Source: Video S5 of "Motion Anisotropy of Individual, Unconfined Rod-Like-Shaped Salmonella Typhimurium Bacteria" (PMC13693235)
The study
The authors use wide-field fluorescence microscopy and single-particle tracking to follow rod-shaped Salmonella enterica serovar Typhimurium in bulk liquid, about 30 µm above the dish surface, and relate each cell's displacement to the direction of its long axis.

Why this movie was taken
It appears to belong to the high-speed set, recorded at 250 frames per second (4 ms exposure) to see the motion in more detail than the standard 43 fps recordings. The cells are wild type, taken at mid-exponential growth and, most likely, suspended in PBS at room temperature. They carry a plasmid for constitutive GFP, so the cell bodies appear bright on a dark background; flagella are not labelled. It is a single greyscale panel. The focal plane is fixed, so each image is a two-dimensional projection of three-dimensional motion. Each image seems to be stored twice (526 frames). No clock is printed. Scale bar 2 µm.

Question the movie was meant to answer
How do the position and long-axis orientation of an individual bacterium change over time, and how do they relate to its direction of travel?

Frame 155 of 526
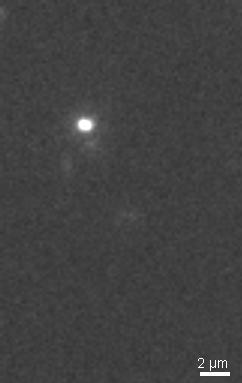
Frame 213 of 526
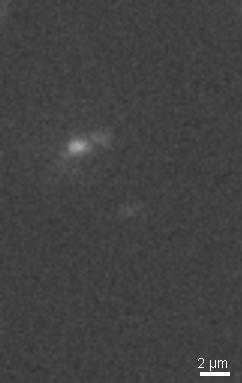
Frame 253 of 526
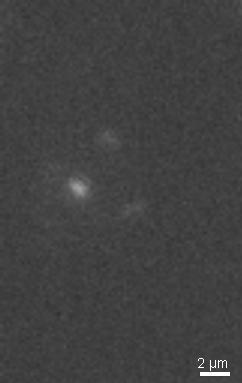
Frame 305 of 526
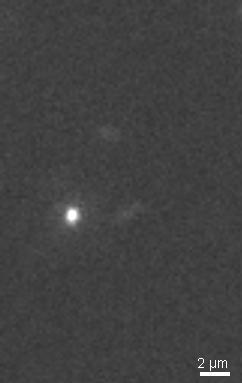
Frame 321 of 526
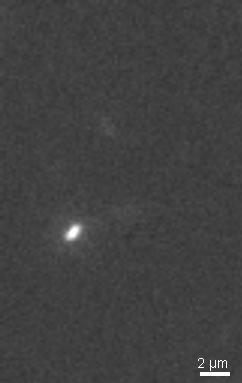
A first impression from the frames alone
Slow phases coincide with focus changes, so the pauses may be swimming through depth at kept thrust. The frames show the swimmer slowing in projection as it goes from bright to dim (about 155-195), again as it goes from dim to bright (about 270-300), and while it is dim before sharpening again (about 405-465). The notes favoured a motor pause at frames 285-305 because the cell became sharp rather than blurred. But it was already dim and soft at 253-270, so travel back toward the focal plane would sharpen it. Inference: the first two stalls could be the outward and return legs of one depth excursion. That would also explain why the heading is similar after the second stall and why the body keeps wobbling during the slow phases. It would remove much of the evidence for motor pauses and would bias two-dimensional displacement statistics toward false stops.

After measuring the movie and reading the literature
One of three slow spells looks real
One swimming Salmonella slows three times in a flat image while also drifting in depth; in one of the three spells the modelled vertical movement is too small to hide an unchanged speed, in one it is probably too small, and in one it cannot be decided.

Does this Salmonella really pause, or swim at full thrust along the optical axis, where a flat image hides motion? The evidence is one cell with three slow phases. Two decisive tests, calibrated depth and labelled flagella, cannot be run on these data, and one test I did run went slightly against me in two phases.

Seen: against a median 13 um/s the cell averages 5.8 (frames 142-193), 5.0 (273-299) and 7.4 um/s (404-440). Frames are distinct, not doubled. The focus drifts: a grainy disc early, a soft core with a wide halo later, as expected from an oil lens looking into water. Slow phases and focus changes do not generally coincide. Strongest blurring (200-245) and the main sharpening (250-262) occur while the cell moves fast; overall correlation is -0.08 (p = 0.33), and it is positive in 2 of 2 sister movies, which contain no comparable stalls.

Modelled: constant 13-15 um/s would need 2.4-2.9, 1.3-1.5 and 1.6-1.9 um of vertical travel. One-way fits give about 1.0, 0.4 and 0.6 um, so about 8, 6 and 9 um/s. Upper limits stay below 13 um/s in 2 of 3 phases (9.0, 10.8) but not the third (14.5). The signs match the first reader's out-and-return idea, though most of the return happens before stall 2.

Imposing full-speed paths on the real images separates the phases. In stall 2 all four fit worse than no movement. In stall 1 the upward path fits slightly better than flat (48363 against 49857), and in 404-440 an out-and-back path does (29142 against 30486). An earlier unsmoothed fit even gave stall 1 full 3D speed, 16.1 um/s. I discount it because depth is ambiguous near focus, but that is a judgement. The body also looks end-on in 61% of stall 1 frames against 20-28% in fast runs.

So both tests reject kept thrust in 1 of 3 phases. In stall 1 they disagree and some upward travel is likely; 404-440 is open. Stall 2 is partly wobble: its minimum rises to 8.8 um/s with long smoothing. The depth scale misbehaves during fast focus crossing (36 um/s at 452-475).

Untested: the cause. A heading swing in stall 1 would suit a tumble, but a motor pause cannot be separated from one.

The caution is not new. The source paper calls its values projections; earlier work says a stationary bacterium and one swimming perpendicular to the plane look alike, and speed drops at Salmonella tumbles are described.

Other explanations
1. Swimming through depth at kept thrust (first reader). For: depth changes with the expected sign in 2 of 2 first stalls; cell end-on-looking in 61% of stall 1 frames (20-28% in fast runs); full-speed paths fit as well as or slightly better than flat in 2 of 3 phases; one unsmoothed fit gives stall 1 full speed. Against: fitted travel is about 30-40% of what is needed in 3 of 3 phases, with limits below 13 um/s in 2 of 3; strongest blurring and refocusing come in fast phases; no full-speed path fits stall 2. Stall 1 about 30%, stall 2 about 10%, 404-440 about 40%.
2. Partial projection: some slowing plus some tilt. Raises stall 1 from 5.8 to about 7.6 um/s; part of the favoured reading.
3. Tracking artefact. Centroid swings with the 5-8 Hz wobble; at 81 frames stall 2's minimum is 8.8 um/s, so wobble makes part of its depth. Net displacement is still 0.43 um in 104 ms. Dim neighbours overlap the swimmer near frames 130-260 and can bias flux. About 15-20%.
4. Bleaching: excluded, flux returns after frame 465.

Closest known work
PMC4659942 (opened, passages) is nearest: 3D tracking of bacteria including S. Typhimurium, stating that in projection a stationary bacterium cannot be told from one moving perpendicular to the plane. Same ambiguity; differs in phase contrast and calibrated library. PMC8390861 (opened, passages): S. Typhimurium tumbles scored from direction and speed drops in 2D projection at 30 fps, citing E. coli tumbles of about 0.1 s; same kind of slowing, no depth. PMC8175578 (opened, passages): 3D chemotaxis tracking, related in method only. Left as new: only a modelled depth estimate for one cell's three slow phases, no new principle.

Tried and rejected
Peak intensity and apparent width as focus measures: rejected, display clipped. Free per-frame depth: bistable near focus; vertical slopes in stall 1 ranged 0.4-15.9 um/s. Smoothed dynamic-programming depth: under-read travel by 25-35% in synthetic tests (1.8 of 2.35, 0.8 of 1.24, 1.1 of 1.53 um), replaced by a path-scaling fit with block bootstrap. Low brightness amplitudes (5e4-6e4) dropped because they fit worst on average, although they fit the dim frames 400-450 best. Doubled frames: not supported. Not run: fixed-cell calibration (no data), out-and-back path scaling, depth fits in the sister movies.

